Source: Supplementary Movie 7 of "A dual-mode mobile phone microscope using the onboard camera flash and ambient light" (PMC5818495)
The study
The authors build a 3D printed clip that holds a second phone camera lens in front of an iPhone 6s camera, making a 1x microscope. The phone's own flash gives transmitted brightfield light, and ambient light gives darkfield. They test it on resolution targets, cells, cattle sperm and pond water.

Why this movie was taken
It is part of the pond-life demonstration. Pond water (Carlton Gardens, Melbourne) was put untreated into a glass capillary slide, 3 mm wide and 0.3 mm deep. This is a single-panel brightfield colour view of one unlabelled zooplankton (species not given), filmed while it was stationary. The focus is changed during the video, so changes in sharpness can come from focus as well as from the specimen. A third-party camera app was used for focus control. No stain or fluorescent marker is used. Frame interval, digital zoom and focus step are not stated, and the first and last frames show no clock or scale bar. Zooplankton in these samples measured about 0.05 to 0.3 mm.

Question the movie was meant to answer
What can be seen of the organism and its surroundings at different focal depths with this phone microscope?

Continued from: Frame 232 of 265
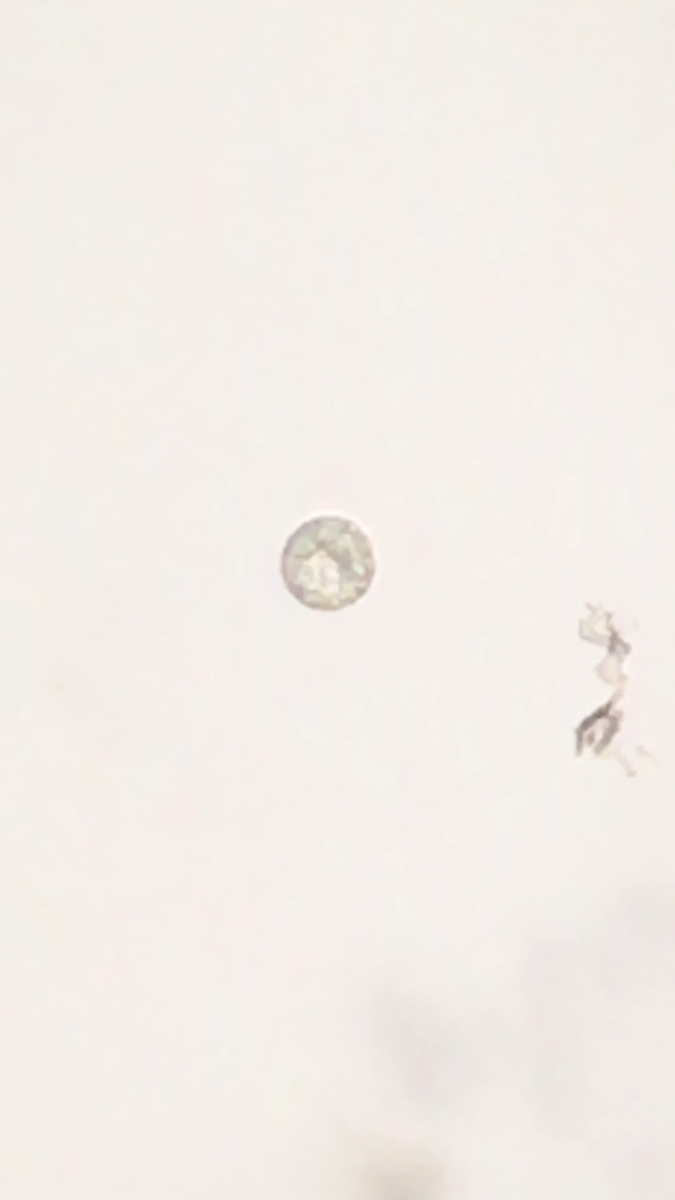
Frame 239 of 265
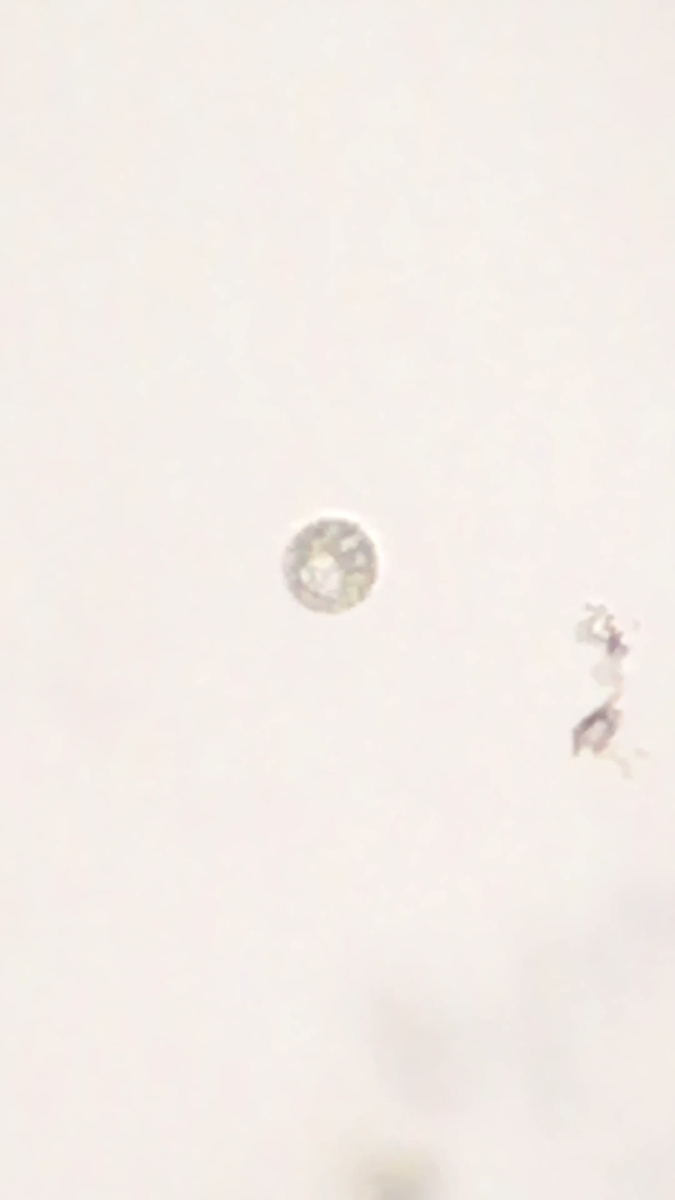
The organism's contents again look like standing inclusions seen at another depth, but from a different aspect than during the first stay at this focus. The pale granules beside the centre merge gradually into a bright patch, while small bright bodies near the margin, mostly on one side, stand out with dark gaps radiating between them. The detritus softens and changes tint in step, so refocusing drives the change within this interval. The general plan recalls frames 67 to 100, yet the patch is further off-centre and the marginal bodies lie in other places. Some of the difference is removed by a turn of about ten degrees; the rest suggests a slight tip or changed contents. The patch is still best read as light gathered by the rounded body and its inclusions, not a filling contractile vacuole.

The body edges toward the detritus by roughly a twentieth of its width as the focus changes, as it did at the same stage of the first pass, so much of that is refocusing. Even so, it now lies about 7% of its width further from the detritus than it did at frame 67, at the same focal setting. A loose body that has been nudged and turned fits this. No swimming or shape change appears, and a cyst, an egg or a resting cell remains possible.

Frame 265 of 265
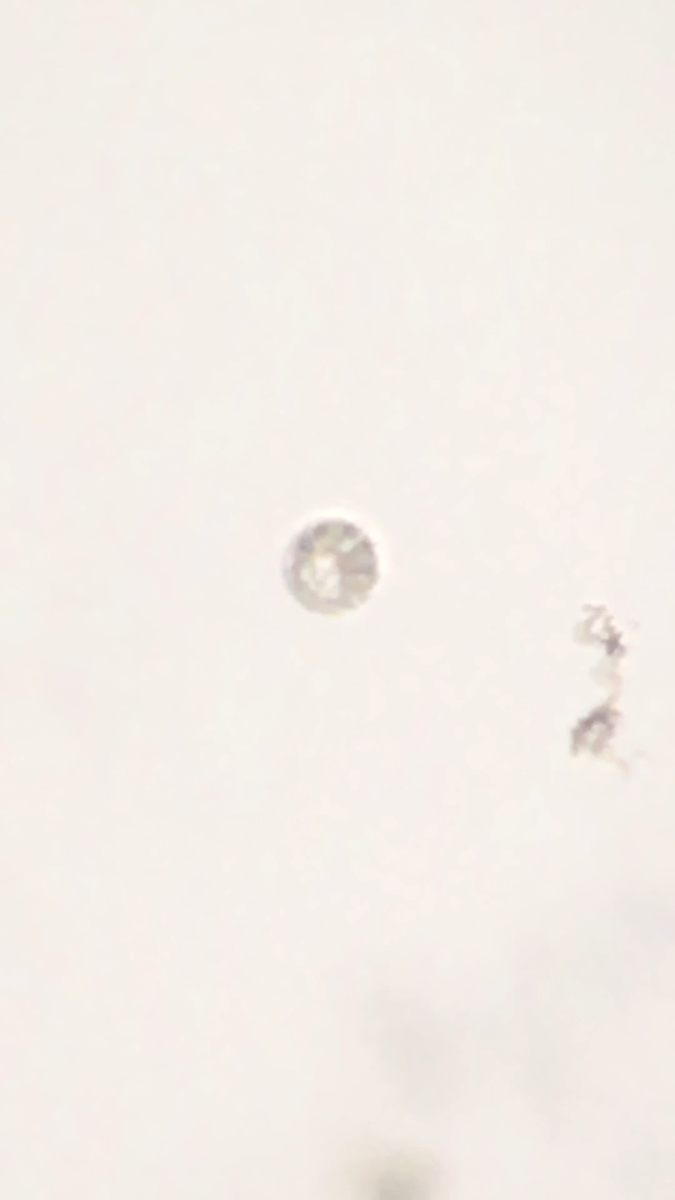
The organism ends quiescent, holding its outline and, within a couple of percent of its width, its place beside the detritus. With the focus now nearly steady, its contents turn by no more than a few degrees. It therefore moves less here than during frames 91 to 120 at the same focus, so the earlier rocking was intermittent rather than a steady spin.

Its contents keep the same plan: a pale cluster with dark gaps radiating from it toward the detritus side. The small bright bodies there fade into broader grey sectors, while one elongated body near the margin brightens and dims without travelling. The detritus softens only a little at the start, so slight defocus probably explains most of this, though small internal movements could hide in such blur. The pale cluster sits somewhat off-centre, which suits a real group of inclusions better than light focused by a symmetrical body, unless the flash light is slanted.

Across the movie, no swimming, contraction or vacuole cycle was visible, but the body shifted and turned slightly while its surroundings stayed fixed. A reserve-packed cyst or egg lying loose fits well, and a rounded living cell or spherical colony isn't excluded. Slow turning could be passive, so viability can't be judged.

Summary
The organism is probably a resting stage or quiescent cell: a round body with a firm outline, packed with many refractile bodies that could be lipid or carbohydrate reserves, food vacuoles or vacuolated cytoplasm. Ciliate cysts are mostly spherical, 15 to 225 µm across (PMC8891572), and rotifer resting eggs hold many lipid droplets (PMC2667189), so both remain candidates. No cilia, pseudopods or mouth were resolved.

No swimming, contraction or sustained shape change was visible; the outline looks about a tenth narrower near sharp focus and widens again on refocusing. With the frame interval unknown, frame numbers serve as times. The contents resolved from a pale mass (frame 1) into separate bodies (28–47), then gave way to a central bright patch (67–122). They reappeared around 138, blurred with a grey central patch (158–205), and resolved again at 213–229. By 239–265 a pale cluster with radiating dark gaps remained.

Refocusing explains the broad sequence, because the detritus sharpened and blurred in step, but the organism also moved. During steady focus (70–122) it slid about a twentieth of its width and its contents turned back and forth by several degrees, while the detritus and clumps stayed fixed. When the same focus returned, the detritus looked identical but the contents did not. The second and third passes match after a turn of about ten degrees; the first pass differs more, as if the body had tipped between passes or its contents had rearranged. The inclusions of the last two passes are therefore lasting, in a loose, slowly rocking body.

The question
The movie answers this partly. Refocusing reveals a smooth margin and many inclusions, seen best at frames 40–47, 138–144 and 219–229. An irregular darker gap beside the centre shows at 138–152 and 213–232, and radiating sectors show at 239–265. Frames 1 and 158–205 give little beyond an outline and diffuse contents. Because the organism turned between passes, the focal series is not a clean stack through one fixed orientation.

Around the organism, one neighbouring particle resolves into probable detritus with projections and a dark grain, while larger clumps remain blurred, so they probably lie at other depths. The organism's identity, nucleus, wall, feeding structures and viability cannot be established. Without focus steps or a scale bar, neither the depth nor the size of structures can be measured.

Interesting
1. The body turned and shifted while its surroundings stayed still (clearest at 91–120). Weak water movement rocking a loose body is the simplest cause. Slow ciliary beating is possible, and ciliates typically rotate inside the cyst before leaving it (PMC8891572), though here the outline shifted too. Confidence is high that it moved and low for the cause. Longer filming at fixed focus, with small free particles nearby to report currents, would test this.

2. The dark gap beside the centre recurs on the second and third passes and turns with the granules (146–152, 213–219). It could be granule-poor cytoplasm, perhaps around a nucleus, or space between inclusions. Confidence is moderate that it is a lasting feature and low that it is a nucleus. A DNA stain with confocal sectioning would test this.

3. A grey band outside the granules is uneven near sharp focus (40–47) and thins by 225, and the bright halo that replaces it is strongest along the same part of the edge at 53, 232 and 265, although the contents had turned. That favours refraction under slanted light, with room for only a thin wall or cortex. Confidence is moderate. A cellulose or chitin stain, polarised light and calibrated focus steps would help.

4. Radiating dark gaps appear at one focal setting (91–110, 239–265). They could reflect radially packed reserves, peripheral vacuoles or cells of a colony; optical shadowing is also possible. Confidence is low. High-resolution imaging with lipid stains and chlorophyll fluorescence would separate these.

